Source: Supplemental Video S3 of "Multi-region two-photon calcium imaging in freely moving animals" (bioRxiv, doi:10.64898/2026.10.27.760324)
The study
The authors build a 1.1 g head-mounted two-photon miniscope (MINI2P-II) and implantable periscope lenses (GPA) that shift the image sideways, so that two miniscopes can sit over neighbouring brain areas. They test the system in mice and zebra finches.

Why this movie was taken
It belongs to the test of two miniscopes on one hemisphere. An adult transgenic mouse (CaMKII-tTA/tetO-GCaMP6s) carries both while foraging for crumbs in an 80 cm square box with a white paper cue on one wall. Excitatory neurons express the calcium sensor GCaMP6s (shown in grey, brighter when calcium rises). Top left: retrosplenial cortex (RSC, FOV1). Top right: posterior parietal cortex (PPC, FOV2), both in the right hemisphere. Bottom left: fixed drawing of the recording sites. Bottom right: overhead infrared view of the mouse and cables. Imaging at 7.5 Hz, 3-frame running average, replayed at 3x; printed clock 0.26 to 64.74 s. Each field is at most about 450 µm wide; no scale bar.

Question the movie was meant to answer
What can be seen of cell activity in the two areas at the same time, and how steady are the images, while the mouse moves freely?

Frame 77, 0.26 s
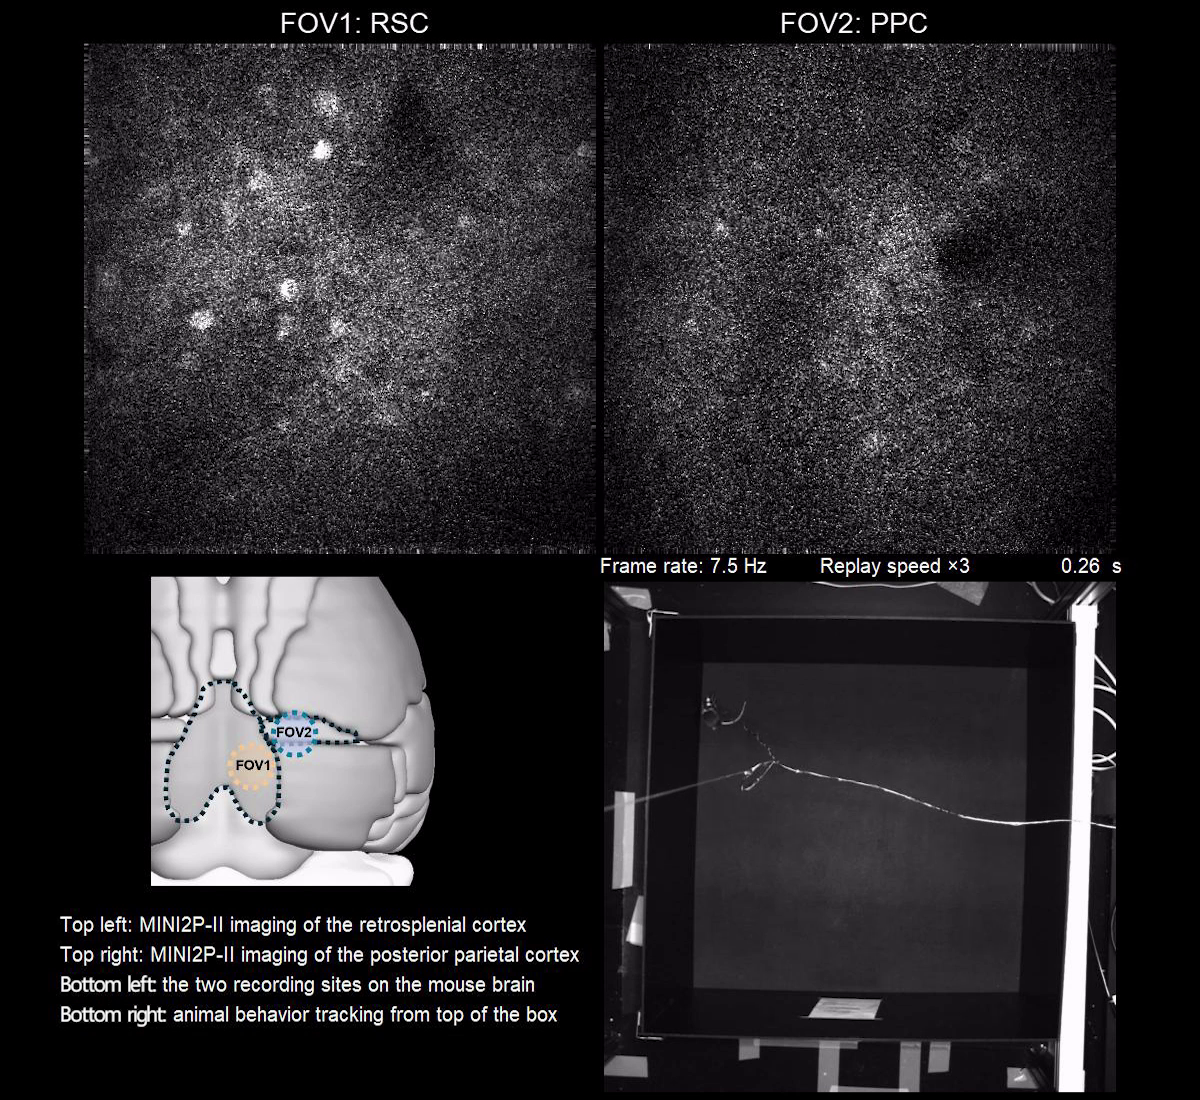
Excitatory neurons in two neighbouring areas of the right hemisphere are being watched while the mouse forages. When such a neuron fires, calcium enters through voltage-gated channels and binds GCaMP6s, so its soma brightens; the sensor decays over roughly a second or more, so each flash reports a recent burst rather than single spikes. In other rodent work, retrosplenial cortex (RSC) combines head direction, position and landmarks, while posterior parietal cortex (PPC) carries posture, self-motion and movement planning. The two areas are connected, so recording them together can test whether their activity is related, provided the same cells stay in focus as the head moves.

At the start, RSC has a sparse set of bright neurons: about half a dozen compact somata stand out, one with a darker centre, as expected when the sensor is excluded from the nucleus. PPC is quieter or dimmer, with only a few faint somata. Hazy signal between cells is probably neuropil and out-of-focus cells, and the dark patch in each area is probably a blood vessel's shadow. The mouse is near a corner away from the cue wall. One frame cannot separate firing from high resting fluorescence, nor low PPC activity from weaker expression or optical access.

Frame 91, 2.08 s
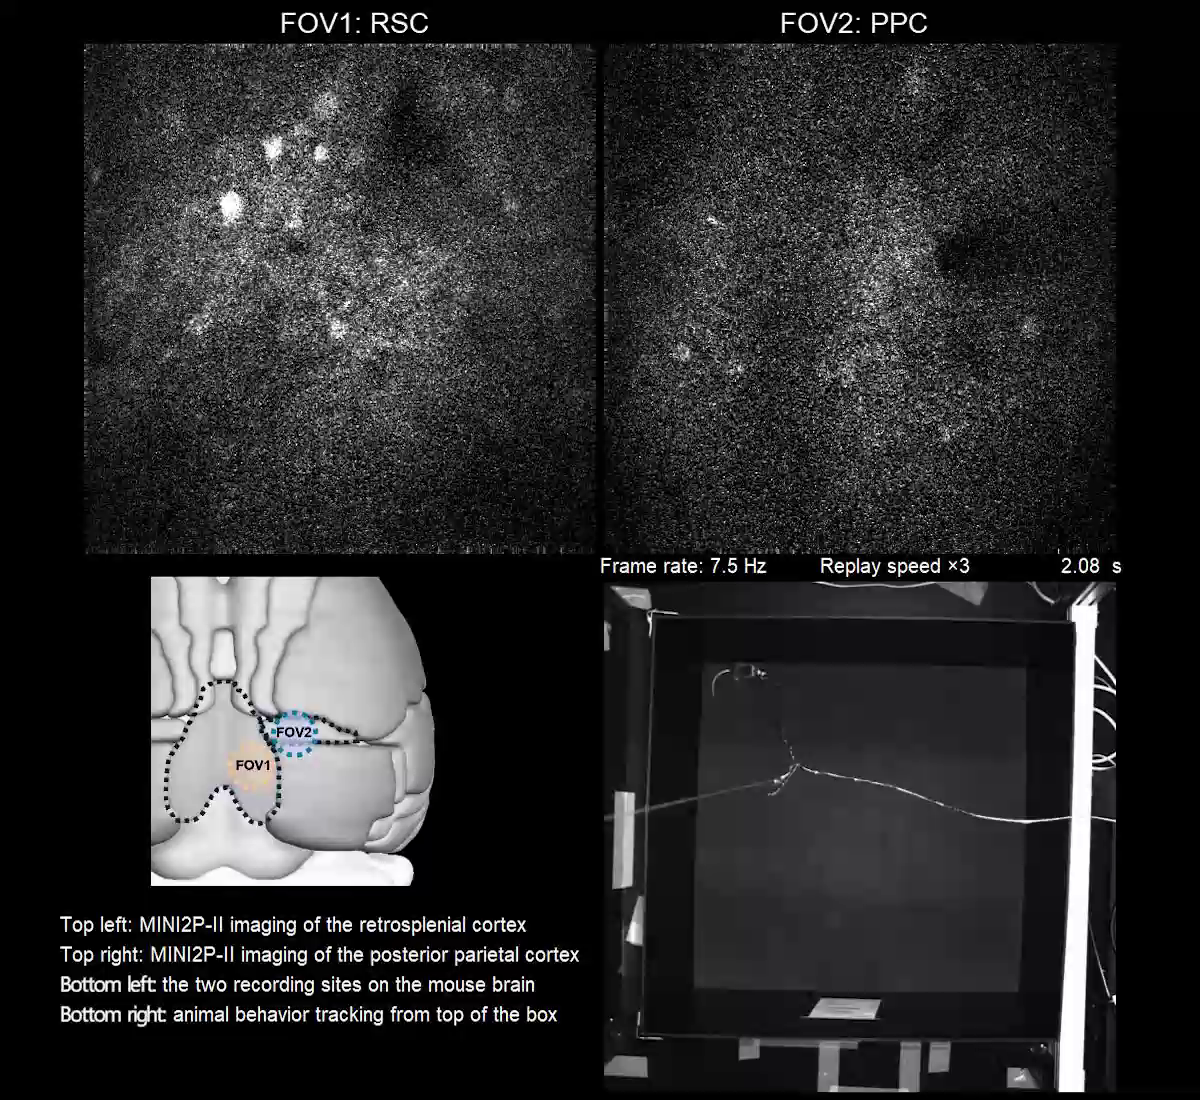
Within about two seconds, RSC swaps part of its active set of neurons. One soma that was barely visible becomes the brightest in the area by about 0.5 s and stays so; a neighbour nearer the vessel shadow follows by about 0.9 s. The bright cells lower in the field fade over roughly a second, as expected when firing stops and calcium is cleared while GCaMP6s lets go of it. Sustained brightness in the new cell probably means repeated bursts, though slow sensor decay contributes.

PPC is less quiet than it first looked: one faint soma brightens and dims between about 1.2 and 1.8 s, and two others become visible near the end.

Meanwhile the mouse moves along the wall opposite the cue and appears to turn. New heading, position or movement could drive the RSC swap, but one episode cannot separate them. The vessel shadows and several somata stay in place, which argues against a large focus shift, though a small one could still alter individual cells.

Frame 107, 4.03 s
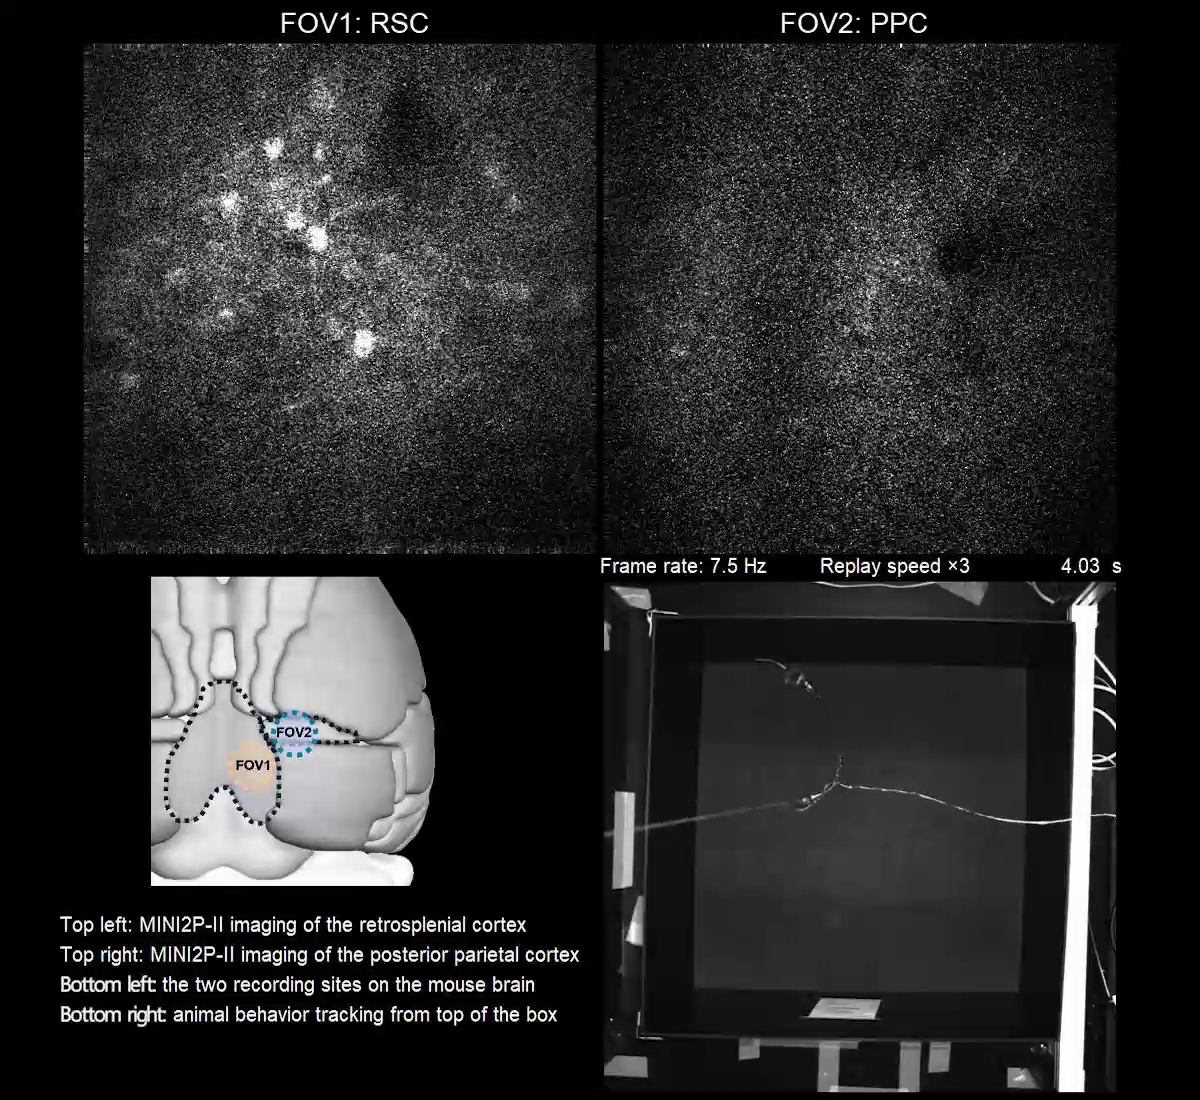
RSC hands activity to another group of neurons as the mouse turns. The soma that had dominated stays bright until about 3.1 s and then fades, so its burst firing has probably stopped or slowed. Two adjacent neurons in the middle of the field take over, one brightening by about 3.1 s and its neighbour by 3.4-3.6 s. A third, farther from the vessel shadow, flares by 3.6 s. This staggered order suggests separate bursts rather than one shared rise. A thin process, probably a dendrite, lights up at about 3.4 s and then dims, with no soma visibly attached.

PPC goes the other way: its clearest soma is bright from about 2.5 to 3.1 s, then fades, leaving almost no distinct cells. Its haze also dims, so reduced neuropil activity or a slight focus change is possible.

The mouse turns from the wall toward the arena interior by about 3.4 s. Heading-related input could recruit the new RSC cells, but position and self-motion change too. The vessel shadows stay put, so lateral movement of the tissue does not explain the switch.

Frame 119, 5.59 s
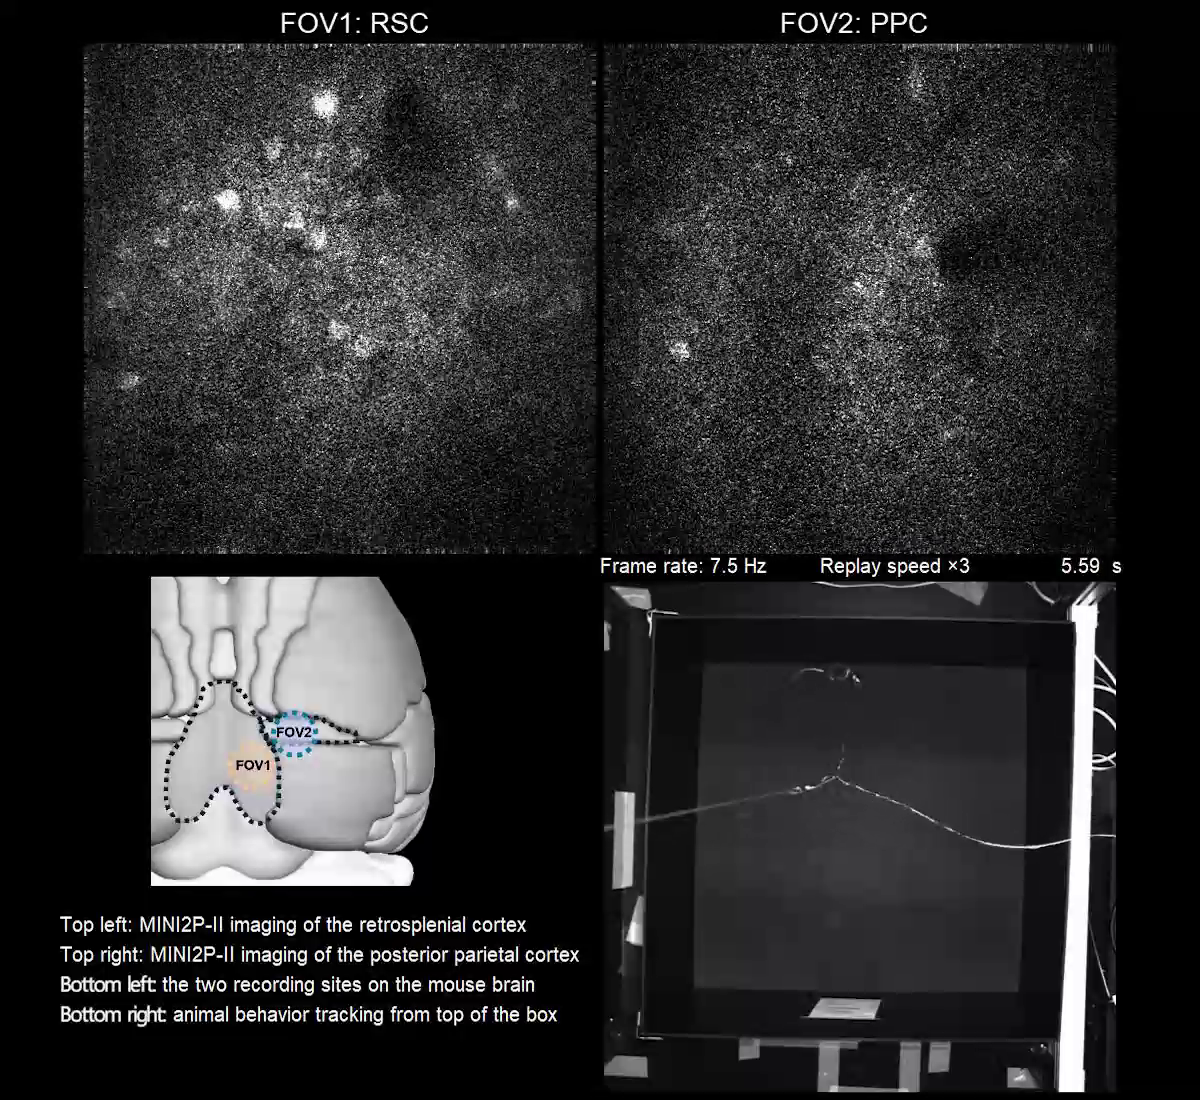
RSC shifts its activity again, as some neurons wind down while others begin to burst. The middle pair and the neuron farther from the vessel shadow stay bright until about 4.5 s, then fade over roughly a second, consistent with reduced firing, calcium clearance and slow sensor decay. A soma near the vessel shadow, bright at the start but dim by 4.0 s, brightens again by 4.8 s and becomes one of the strongest cells, so a neuron already seen active is firing anew. Another, which had been moderately active, strengthens by 5.3 s. Neighbouring cells thus rise and fall at different times, which a uniform brightness change would not produce.

PPC becomes more active: one soma appears by 4.9 s, and the cell far from the vessel that had been PPC's clearest near 2.6-3.0 s flares a second time by 5.3-5.6 s. Its haze also recovers, so a small focus shift may contribute alongside neuropil activity.

The mouse moves a short way parallel to the wall opposite the cue. Changes in self-motion, heading or position could recruit cells in both areas, but their near-coincidence does not show that one area drives the other.

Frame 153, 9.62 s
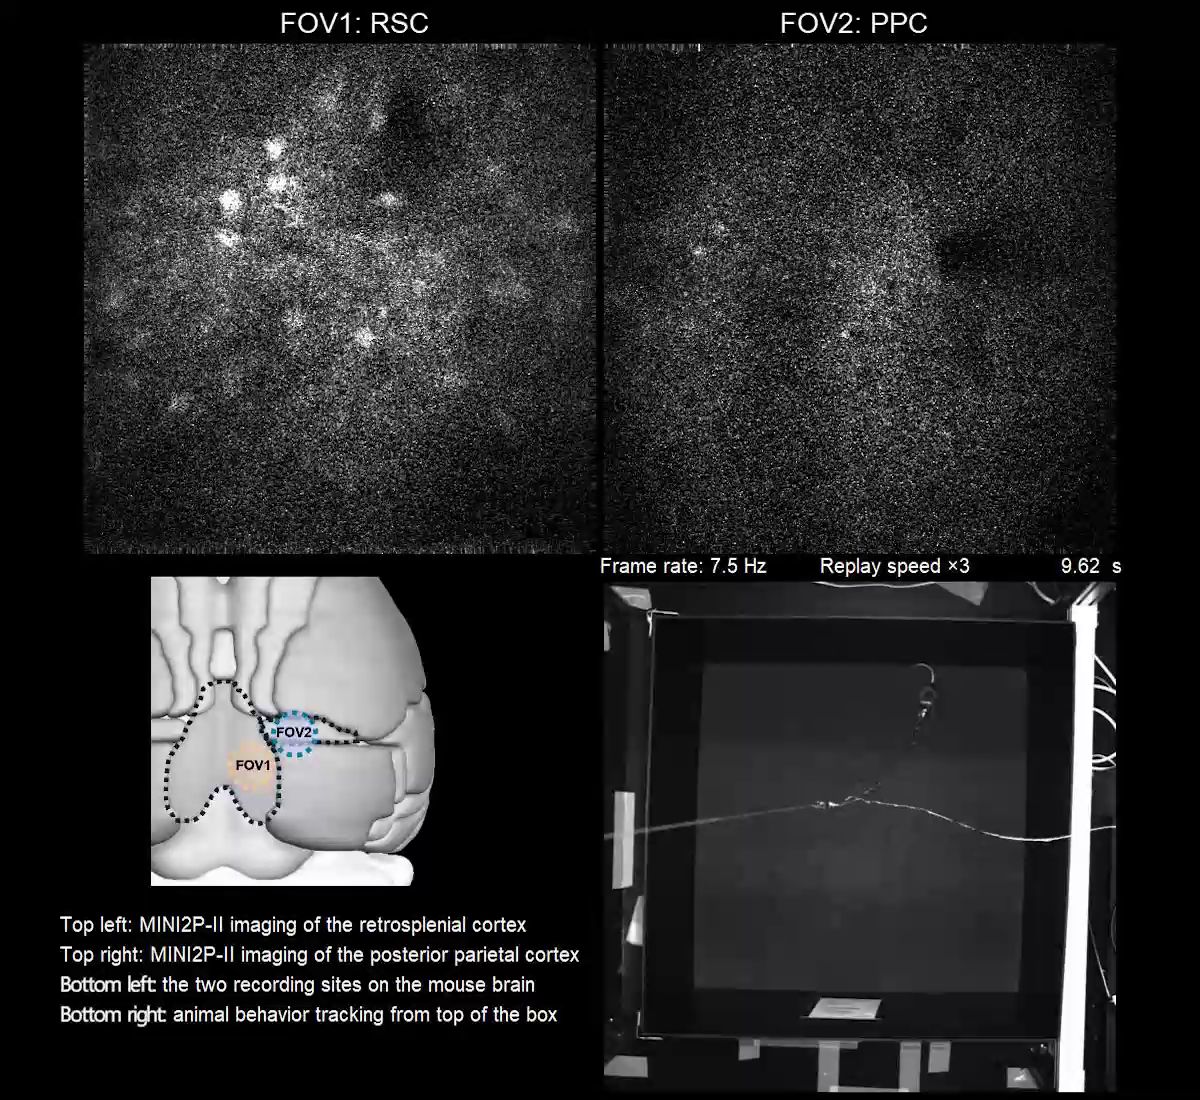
RSC recruits another group of neurons, some of them active earlier, mostly before the mouse's clearest change of direction. The soma beside the vessel shadow fades from about 6.4 s, so its burst firing has probably slowed. By 7.5 s, a nearby soma that had been bright in the first few seconds fires again and another appears just beyond the shadow; by 8.3 s, two more brighten, one in the middle of the field. A neuron at the edge away from the vessel joins even earlier, by about 6 s. The cell that strengthened earlier stays bright for the whole interval, probably through repeated bursts, since one transient should have decayed.

The mouse creeps along the wall until about 8.4 s, then swings roughly a quarter turn by 9.0 s. The completed turn therefore cannot have caused the earlier recruitment, though position, smaller head movements or turn preparation could. One further RSC soma flares by 9.6 s, after the turn, making heading a plausible but untested input.

PPC loses its brightest soma by about 7.5-8 s, one small cell flickers near 8 s, and two faint ones appear elsewhere by the end. RSC stays active meanwhile, so the two areas do not simply rise and fall together.

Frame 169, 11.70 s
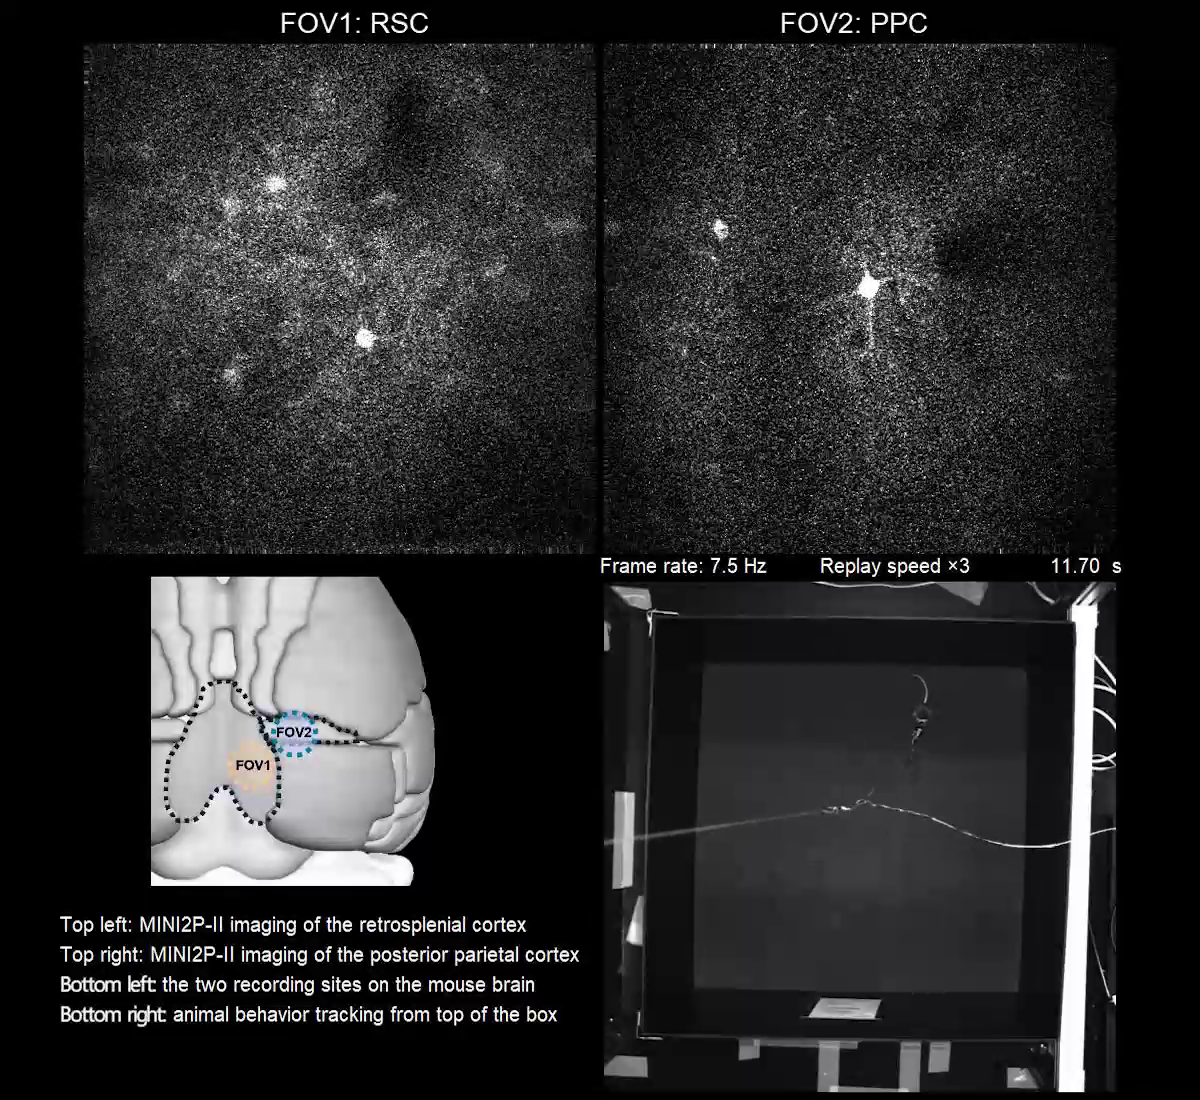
A PPC neuron fires what is probably an intense burst, filling its dendrites as well as its soma with calcium signal. Its location shows only faint spots until about 11.05 s, yet by 11.3 s the soma is the brightest in PPC, with thin processes radiating from it that are strongest near 11.6 s. Action potentials spreading back into the dendrites and opening calcium channels there would explain this. A second PPC soma, farther from the vessel, also brightens by 11.3 s and is stronger by 11.7 s.

RSC meanwhile narrows to fewer active cells. Its cluster near the vessel mostly fades, though one member stays bright. A soma lower in the field peaks near 10.7 s, and a mid-field cell that had dimmed flares again by 11.3 s, suggesting a new burst.

The mouse stays in place with only a small posture change. That movement or a shared input could underlie the near-coincident flares, but the frame averaging obscures their order. The PPC vessel shadow keeps its outline and the lit processes belong to this one cell, so a focus shift is an unlikely main cause.

